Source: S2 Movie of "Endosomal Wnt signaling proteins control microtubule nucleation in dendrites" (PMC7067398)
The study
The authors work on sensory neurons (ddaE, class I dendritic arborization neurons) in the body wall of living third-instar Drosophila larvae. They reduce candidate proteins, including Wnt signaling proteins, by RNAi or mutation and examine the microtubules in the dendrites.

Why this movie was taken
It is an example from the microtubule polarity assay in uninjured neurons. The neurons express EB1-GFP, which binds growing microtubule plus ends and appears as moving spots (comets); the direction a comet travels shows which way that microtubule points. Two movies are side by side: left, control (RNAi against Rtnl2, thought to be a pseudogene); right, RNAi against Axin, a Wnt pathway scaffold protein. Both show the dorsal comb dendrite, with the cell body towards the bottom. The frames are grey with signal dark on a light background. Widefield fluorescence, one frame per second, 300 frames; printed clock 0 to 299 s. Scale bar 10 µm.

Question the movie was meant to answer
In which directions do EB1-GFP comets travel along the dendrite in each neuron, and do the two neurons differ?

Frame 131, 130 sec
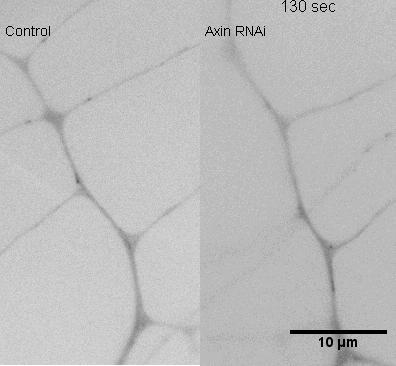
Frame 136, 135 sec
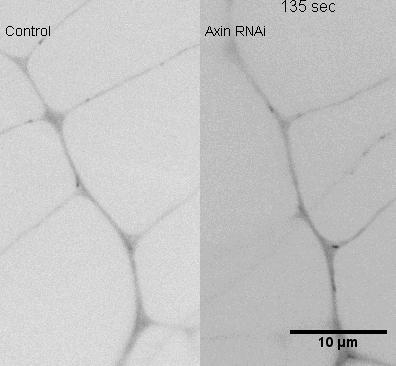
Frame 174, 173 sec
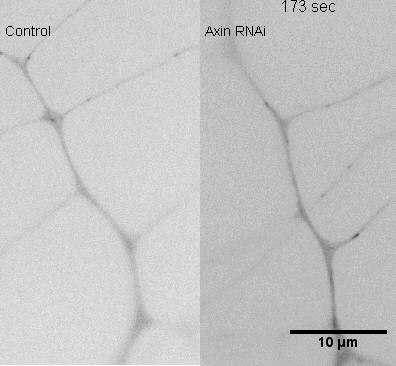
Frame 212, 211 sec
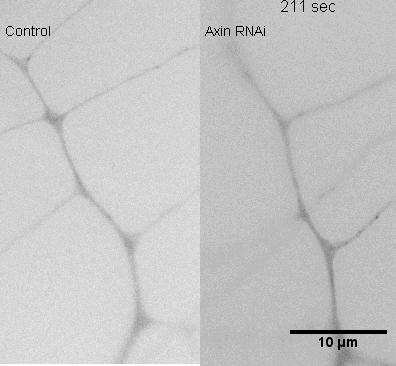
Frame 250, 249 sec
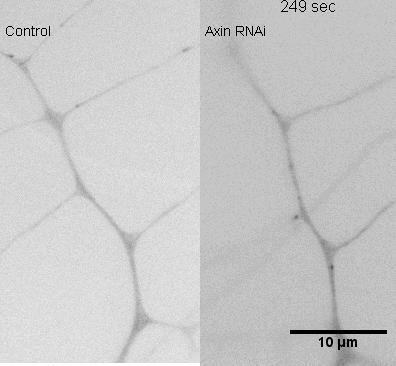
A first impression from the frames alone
Two side-branch plus ends in succession turn away from the cell body at the same junction. Seen: a comet from the upper right branch passes the distal edge of the junction and runs outward in the trunk (about 147-205 s). A second from the same branch does this at about 217-249 s. Known: plus ends entering a dendrite junction are normally steered toward the cell body. Inference: misrouting of existing ends, as well as misplaced nucleation, can produce plus-end-out microtubules when Axin is reduced. Using the same exit twice suggests either a general steering loss or an established plus-end-out microtubule in the distal trunk that later ends follow.

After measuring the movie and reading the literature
Two side-branch microtubules turn outward at one junction
In one fly sensory neuron with reduced Axin, 2 of 5 growing microtubule tips arriving from side branches turned away from the cell body, both at the same junction, while the other 3 stopped; the only 3 tips whose exit could be followed in two control neurons turned towards the cell body.

The deciding test, exit direction at many junctions with and without Axin, could not be run here. What follows is 2 of 5 arrivals in one neuron, both at one junction.

In dendrites of fly sensory neurons most microtubules grow towards the cell body, so a tip arriving from a side branch must choose the right exit at the trunk. The first reader reported that in the Axin RNAi neuron two tips in succession chose the wrong one. The pixels show it.

The first comet appears in the upper right branch at about frame 133, crosses the junction along its distal wall and grows about 5 µm outward until about frame 212. The second starts about 4 µm out in the same branch at about frame 173, follows the same line and turns outward at about frame 240, but fades within about 1 µm. Both tracks are gap-free. A trunk comet passes inward during the first crossing, yet the spots remain separate. The two are different plus ends, since the second starts while the first is growing.

The other 3 Axin arrivals stopped at or in a junction. Of about 7 control arrivals, 3 turned inward, none outward and 4 gave no exit. The two inward turns in the S3 control are a close comparison: same crossing along the far wall, opposite turn, though that neuron is injured. Exact p is 0.10 for followed exits and about 0.15 for all arrivals, so no difference in rate is shown. S3 offers no Axin test.

Seen: these outward tips came from existing side-branch microtubules. Untested: why. The same hairpin strips Apc2 from branch points, and Apc2 recruits steering proteins, so weaker steering is expected. But an outward comet was already in the distal trunk at frames 1-32, so an earlier plus-end-out microtubule may have served as a rail. Another outward comet appears inside the lower right junction, so the neuron also makes outward growth at a junction.

The paper plots these very comets. Fig 3B is a kymograph of this neuron's trunk with both outward lines, which seem to start at the junction because the side branch is left out. The polarity score takes only direction, and I found no discussion of turning in the passages searched.

Outward turning when steering fails is a known idea (PMC5940173); what is left as new is a followed example under Axin RNAi. Its use is as a caution: trunk polarity alone cannot separate nucleation from steering. Existing control, Axin and γ-tubulin RNAi movies could settle it, since γ-tubulin RNAi spares Apc2 (S5 Fig legend; figure not opened).

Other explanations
1. A pre-existing plus-end-out microtubule in the distal trunk acts as a rail, left by altered nucleation (the paper's mechanism). For: an outward comet is already in the distal trunk at frames 1-32, before event 1, and both tips follow one line. Against: nothing shows that the tips follow that microtubule. About 30%. It makes 'the first turn lays the track for the second' unnecessary.
2. Ordinary variation or local geometry: about 10% of control comets are plus-end-out, and some may be such turns. For: both events are at one junction and the difference is not significant. Against: 0 of 3 followed control exits. About 25%.
3. Artefact: identity swap, or start in the junction. Against: spots resolved, tracks gap-free, event 2 isolated. About 5%.
Not exclusive: another outward comet, in the lower right branch, does appear inside its junction at frame 131, so outward growth in this neuron also arises at a junction.

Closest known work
Nearest: PMC5940173 (opened, passages). It states that kinesin-2/Apc steering stops a microtubule growing into a branch point from turning away from the cell body and making a plus-end-out microtubule (citing Mattie 2010 and Weiner 2016), and shows that Axin RNAi reduces Apc2 at branch points, with the same neuron type, control and hairpin. Left as new: two followed outward turns in one Axin RNAi neuron; in the passages read it shows no comet turning under Axin RNAi.
PMC7067398 (opened, source): mixed polarity in Axin RNAi, same neuron plotted, read as nucleation.
PMC7394546 (opened, passages): kinesin-2 guides plus ends in class I cell bodies; different site, no Axin.
PMC11703082 (opened, passages): Wnt ligands place nucleation sites; no turning assay in the passages read.
Mattie 2010 and Weiner 2016 were not found in the open collection and were not read; they may hold control turning rates.

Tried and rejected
Identity swap with the inward trunk comet: spots stay resolved. Origin in the junction: both tips tracked from within the branch. Drift or repeated frames: excluded. Event 2 as regrowth of event 1's own tip: it starts while event 1 is still growing. 'First turn lays the track for the second': an outward comet already existed at frames 1-32. Tracker positions of the two stopped comets after they fade drift back along the branch and were not used as movement. More Axin arrivals sought in S3: none reach the traced junctions.
Results against the steering reading: p = 0.10 and 0.15; 3 of 5 Axin arrivals stopped; a trunk comet passed inward normally; event 2 hardly enters the trunk; an earlier outward comet was already present; another outward comet started inside a junction; 4 of about 7 control arrivals gave no exit, one of them heading towards the opposite branch.

